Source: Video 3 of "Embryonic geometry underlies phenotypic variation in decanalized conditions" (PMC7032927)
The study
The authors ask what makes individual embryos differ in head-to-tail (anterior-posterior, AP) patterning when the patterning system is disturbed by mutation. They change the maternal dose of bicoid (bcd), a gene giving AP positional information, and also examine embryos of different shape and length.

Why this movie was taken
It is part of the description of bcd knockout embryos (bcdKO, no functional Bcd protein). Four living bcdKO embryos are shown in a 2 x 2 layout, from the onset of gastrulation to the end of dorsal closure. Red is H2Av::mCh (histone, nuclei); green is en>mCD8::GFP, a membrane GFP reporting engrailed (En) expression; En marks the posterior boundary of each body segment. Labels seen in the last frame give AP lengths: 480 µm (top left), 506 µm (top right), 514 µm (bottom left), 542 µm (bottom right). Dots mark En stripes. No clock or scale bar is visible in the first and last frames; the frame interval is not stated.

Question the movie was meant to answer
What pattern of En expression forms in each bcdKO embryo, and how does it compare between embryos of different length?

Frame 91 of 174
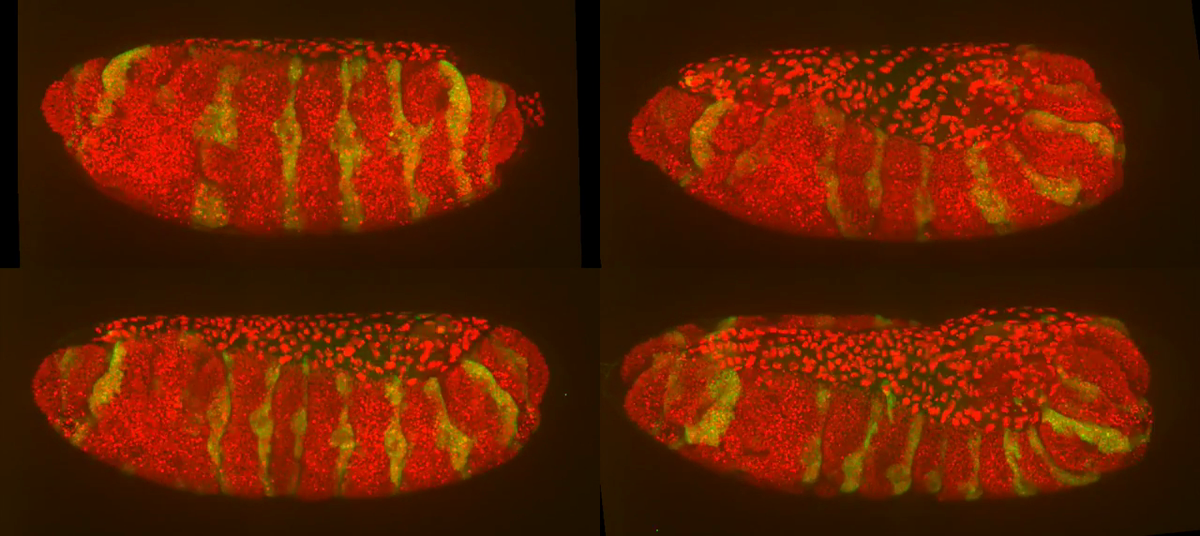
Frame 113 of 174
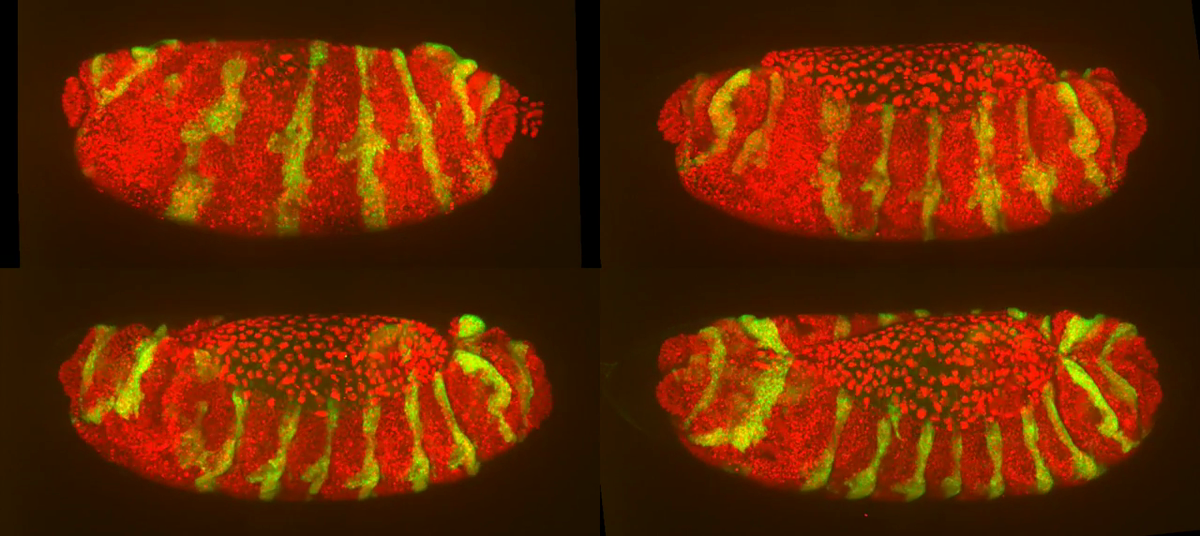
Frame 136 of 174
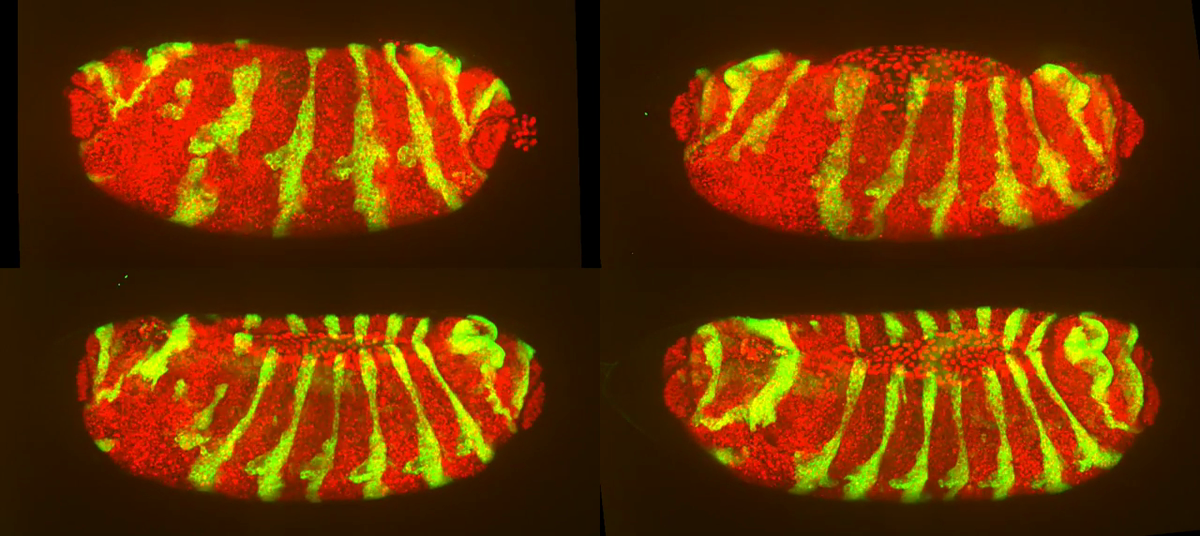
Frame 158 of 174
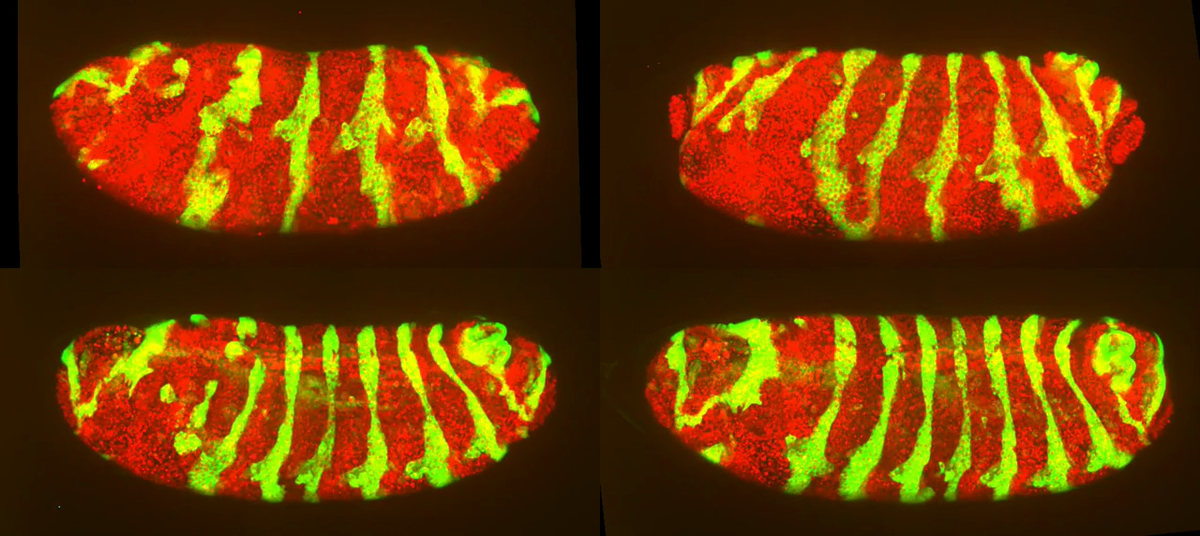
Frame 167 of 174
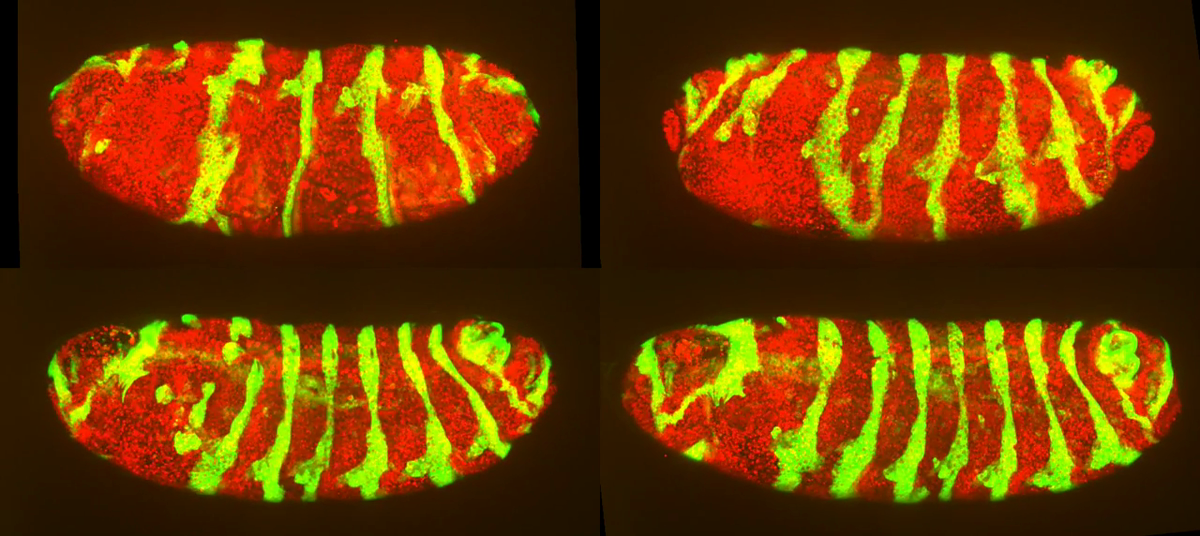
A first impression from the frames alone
Segment number seems to change around the circumference: stripes join or fork like dislocations. Seen: at 506 µm the first two trunk stripes are separate dorsally and laterally but join ventrally in a U around En-negative cells. The U is suggested near frame 94-104, clear by 109, and face-on by 153. At 480 µm the first stripe is broad, starts as two blocks, and looks forked ventrally once the embryo rolls (163-172). Two of four embryos therefore have no single stripe number at every dorsal-ventral level. Inference: the pattern may sit between two integer segment numbers and resolve the mismatch with a local defect at the front of the trunk, with the choice differing along the dorsal-ventral axis. The background gives one count per embryo and does not raise this.

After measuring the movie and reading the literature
Two body stripes join ventrally in one embryo
In one of four fly embryos lacking Bicoid, the two front-most trunk stripes of a segment-marker gene are separate on the side but join into a U near the belly; the other three have a ragged, lobed or accessory front stripe but no proven junction, and the cause was not tested.

What is missing comes first. Pair-rule expression in these embryos, their far sides, and enough embryos to relate junctions to length are not in the data. The cause is therefore untested, and the firm claim is one U junction in one of four embryos.

Embryos without Bicoid lose head and thorax and keep a variable number of abdominal segments. The authors count one number of Engrailed (En) stripes per embryo and plot it against length. The first reader noticed that the count may depend on how far round the body one looks.

In the 506 µm embryo this holds on the visible face. Its first two trunk stripes are separate dorsally and laterally but run together ventrally in a U, a band of outlined En-positive cells around En-negative ones. The ventral link has 24-32% of stripe brightness at frames 97-118 and 51-62% at frames 148-172, against 2-11% for the next two pairs of that embryo. Some values elsewhere are as high or higher; most I attributed by eye to spurs or double peaks within a stripe, and some in the 480 µm embryo (17-27%) I did not trace. The images, more than the number, carry the claim. The first stripe already leans back at frames 70-74. Spacing narrows late, to 36 px, but after the U is present. The ventral link cannot be seen before about frame 89.

The second example is not a proven fork. The first stripe of the 480 µm embryo begins as two blocks and ends ragged, with two short legs at the edge of view. The 514 and 542 µm embryos have an accessory patch and a lobed base. Irregularity at this border occurs at all four lengths, which does not favour junctions marking lengths between two integers.

The most economical reading, inferred, is imprecise specification at the front of the surviving pattern. In Bicoid-depleted embryos the anterior eve stripe is the most variable and was split in 22 of 98. The source paper's shorter bcdKO embryos show Eve that looks diffuse ventrally, but its longest class, nearest in length to this embryo, shows separate stripes, which counts against a simple link. Later cell loss remains possible.

The paper pictures the U in Figure 5-figure supplement 3D, counts it as two stripes and does not comment in the passages read. It recalls fused denticle belts in bcd mutants; the older cuticle papers were not opened. Video 2, Bicoid-positive, is a weak dorsal-view control. This is a real, single example of a known kind of defect, and a reminder that an integer count can hide partly fused stripes.

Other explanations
1. Between-integer dislocation set by embryo length (first reader), about 12%. For: the count differs around the visible face of 1 embryo. Against: front-stripe irregularity at all four lengths, including 542 µm; several bcdKO embryos between about 502 and 530 µm are all plotted at 6. Untested with one junction.
2. Later cell loss or re-specification between the stripes, about 22%. For: extensive apoptosis in bcd mutants is cited in PMC4302997; the ventral part is not seen before about frame 89. Against: the loop appears almost as soon as the region is visible.
3. Dorsal closure or rolling pulling stripes together, about 5%. For: spacing narrows late, to 36 px. Against: the U precedes that narrowing.
4. Projection glow, saturation or compression, about 1%. Against: cell outlines in the bridge, persistent for more than 70 frames.

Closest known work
Nearest opened: PMC4302997 (Staller 2015, bcd RNAi atlas). The anterior eve stripe is split in 22 of 98 embryos and is the most variable one when single. Same: variable stripe number at the front without Bcd. Differs: blastoderm mRNA, no En, no later outcome, no dorsal-ventral dependence in passages read.
PMC7032927 (source, opened): the same embryo pictured and counted as two stripes; states bcd denticle-belt fusion, citing Frohnhöfer and Nüsslein-Volhard 1986 and 1987 (not opened; may describe the cuticle equivalent).
PMC7332292 and PMC3398401: search results only, not opened.
Left as new: one live example in which two En stripes are separate laterally and joined ventrally.

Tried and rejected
Global-threshold connectivity and a bottleneck link including the dorsal half were not specific. The ventral-half link separates the U from its same-embryo neighbours, but oversegmented peaks elsewhere had to be set aside by eye. Not testable: length dependence (one U), the far side of either embryo, and pair-rule origin. Frame repeats, saturation and rolling were checked.

